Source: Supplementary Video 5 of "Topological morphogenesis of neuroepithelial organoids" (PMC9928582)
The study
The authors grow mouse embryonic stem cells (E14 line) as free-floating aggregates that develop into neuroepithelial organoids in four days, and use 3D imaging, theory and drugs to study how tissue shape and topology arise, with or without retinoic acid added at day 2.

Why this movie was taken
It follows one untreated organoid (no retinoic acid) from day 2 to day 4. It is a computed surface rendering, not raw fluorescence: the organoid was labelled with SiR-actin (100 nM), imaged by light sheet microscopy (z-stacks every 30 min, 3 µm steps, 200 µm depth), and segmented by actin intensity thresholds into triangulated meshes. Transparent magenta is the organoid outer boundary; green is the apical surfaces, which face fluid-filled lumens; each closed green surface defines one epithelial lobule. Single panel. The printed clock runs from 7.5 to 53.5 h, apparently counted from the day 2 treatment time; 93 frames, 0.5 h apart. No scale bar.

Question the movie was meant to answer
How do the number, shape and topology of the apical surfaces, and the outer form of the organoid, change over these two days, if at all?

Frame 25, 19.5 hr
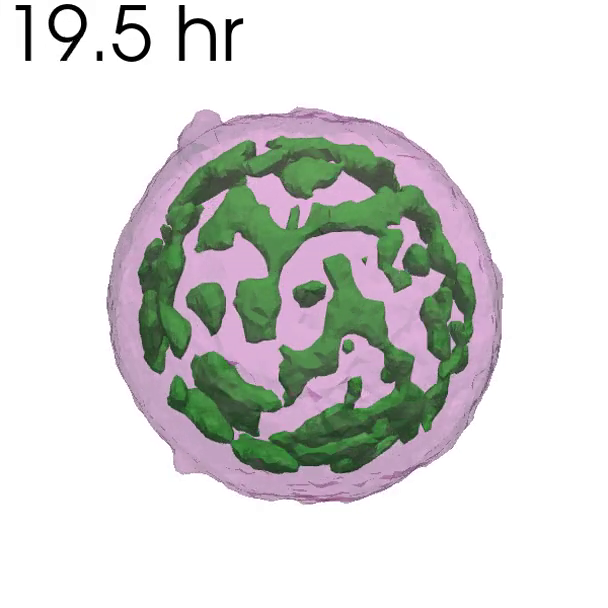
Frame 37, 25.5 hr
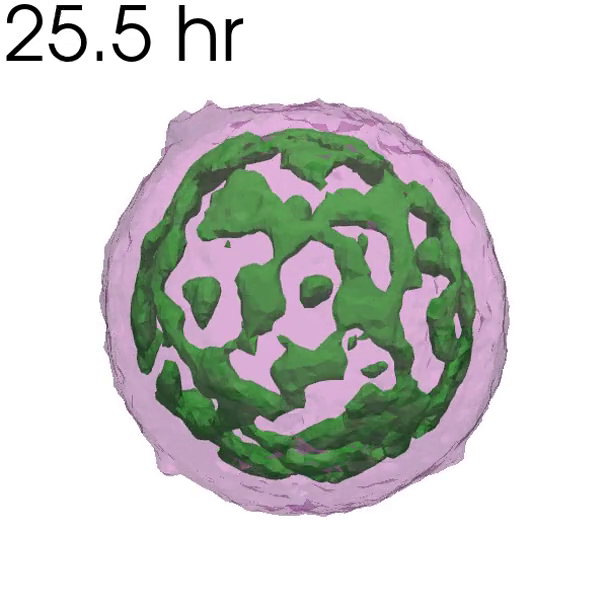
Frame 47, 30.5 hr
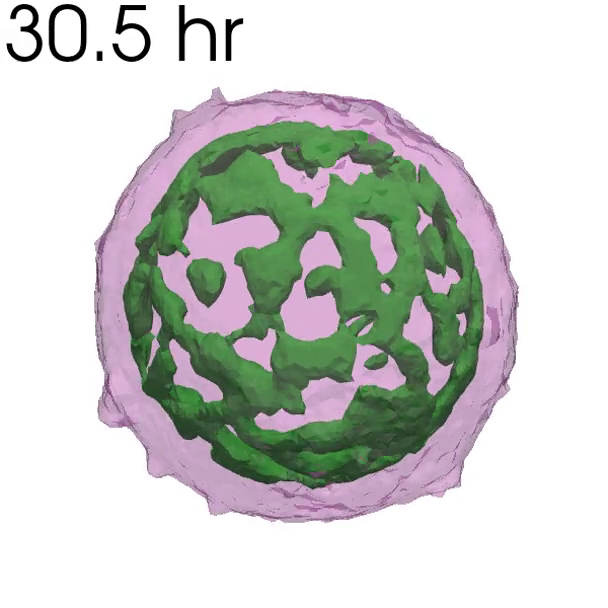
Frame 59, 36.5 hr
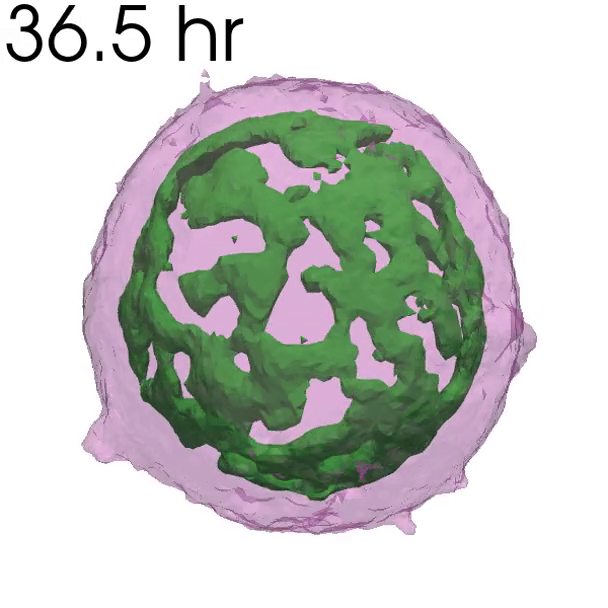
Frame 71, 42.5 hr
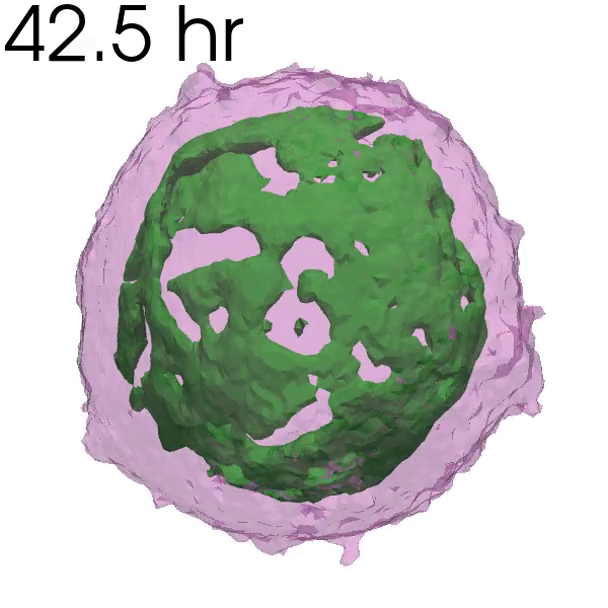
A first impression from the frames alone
An isolated lobule points successive tips in different directions before one contact lasts. The lobule is a teardrop with a downward tip at 23-25.5 h, has an upper-left tip at 27 h and a strand there at 29.5 h, points down again at 30.5-32 h, bridges toward the central surface at 32-33.5 h, touches below at 34-35 h, and joins the central surface durably by 36.5 h. The notes list several contacts but not the repeated change of tip direction. It resembles trial and error: a lumen drawn out toward one neighbour after another, with most contacts failing. Inference: shifting junctional tension, rearranging cells between lumens, or thin actin-rich cords could pull the tips out. Noise near the actin threshold could mimic the finest strands but less easily the broad teardrop shapes.

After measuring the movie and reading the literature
Islet shows several faint actin links before fusing
In one mouse neural organoid, one isolated lobule seems to point at one neighbour after another, but actin images show faint signal toward up to three neighbours at once, and the strongest link rises, dips for about an hour and rises again into the lasting connection.

Not testable here: the depth of each link, the effect of threshold in the 3D stack, the identity of the links, and tension. What follows is one lobule in one organoid.

The lobule does what the first reader saw. In the rendering it points down at 23-26.5 h, upper left at 27-29 h with a one-frame strand at 29.5 h, down again, joins the central surface at 32-33 h, separates, touches the lower flank at 35 h, and joins the centre for good from 35.5 h. The downward tip is older than stated, and downward contact recurs later.

Supplementary Video 3 is the same organoid in SiR-actin, mirrored and seven frames offset, fixed by a stage jump. There the lobule body is a compact triangle with faint punctate links. With wedges of equal width and radius at all angles, raised signal falls in three sectors: upper left in 21 of 28 frames, right in 13, down in 16. Straight up has none and -45 degrees has one. Two or more links coexist in 16 of 28 frames, all three in 6, between 31.5 and 34 h. The right-hand link goes from 87 at 33 h to 57 at 34 h and 108 at 36 h, roughly following the rendered contact, gap and lasting fusion.

Several results go the other way. The downward link at its best is no brighter than the sectors beside the left flank. No single raw level predicts rendered contact: on the right, 64 is joined at 32 h and 79 is separate at 33.5 h. A later right-hand dip has no rendered gap. My first controls were narrower than the link sectors and one exceeded the other in 7 of 28 frames, which is why I repeated the test. Before 31 h the right-hand side is quiet, so turn-taking is not excluded.

'One neighbour after another' is therefore only partly supported. Overlapping links of changing strength, seen through a threshold recomputed for each frame on coarse voxels, fit better. The upper-left thread drops out as the threshold rises; the downward tip at 24.5-26 h does not. Cause is untested.

The nearest known result is the paper's own thin-necked trans fusion (Fig. 2f). Its net counters hide contacts made and lost, and Extended Data Figs 3 and 4 show jagged traces without single lobules. Related papers count lumen fusions without describing lost contacts in the passages read. A transient contact in the RA-treated movie was seen by eye once. This is a modest extension of a known process; more lobules in the 3D stack would decide it.

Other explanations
1. Serial trial and error. For: rendered order; the links peak in turn (upper left 27 h, right 33 h, down 35-37 h, right 36 h); before 31 h nothing is raised on the right. Against: overlap in 16 of 28 frames; the upper-left signal precedes and outlasts its rendered tip; right and lower contacts return to the same places. 0.2.
2. Segmentation noise. For: voxels near 3 um, threshold recomputed per stack, short edges collapsed; single-frame strands; raw level does not map to contact at one threshold. Against: raw links change smoothly over several frames and quiet sectors stay quiet (straight up 0/28). 0.1 for the whole sequence, about 0.5 for the one-frame strand at 29.5 h.
3. Actin debris, midbodies or dividing cells. For: the upper-left thread is largely bright puncta. Against: raised in 21 of 28 frames. 0.1 overall, about 0.3 for the upper-left bead.
4. Pulling by junctional tension or cables: untested, cannot tell. It is a mechanism compatible with 1 or the best explanation, so no separate probability.
5. Stage shift: a real jump at SV3 frames 51-53 and SV7 frames 44-46 lies beside the one-frame strand at 29.5 h. It cannot explain the slower links.

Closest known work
Nearest: PMC9928582 (source, opened). Fig. 2f shows the same process and the same kind of pointed lobule fused through a thin neck. Left as new: in 1 lobule, raised actin toward up to three neighbours at once, and 1 link that dips and returns before lasting fusion.
PMC12238380 (opened, passages): lumen number falls by fusion in three systems; epiblast lumens fuse by cell motion at negligible pressure. No parallel or reversible contact in the passages read.
PMC12390842 (opened, passages): human brain organoids imaged every 30 min, lumen fusions counted. No failed or reversible contact in the passages read.
PMC9930133 (abstract opening only): contractile bulkheads across a bile canaliculus, within one lumen rather than between lumens.
PMC12807866 (abstract opening only): pancreatic lumen shape from pressure and proliferation.

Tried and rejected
- Intensity correlation for the time offset was flat; replaced by the stage-jump match, +7 frames. A check used +8 and is superseded.
- First raw tracking jumped to a neighbour after SV3 frame 52; redone with restarts.
- The first link test used wedges of unequal width and radius (controls narrower), which favours the links. One control exceeded the other by more than 1.2x in 7 of 28 frames in the a check values, so that test alone was not enough. Replaced by matched wedges, where the three sectors persist.
- Farthest-point angle on raw contours is unstable for the blunt core at high thresholds.
- Whole-projection component counts (main 25 down, 23 up; RA 50 down, 41 up) mix occlusion, specks and real events; not used as a rate.

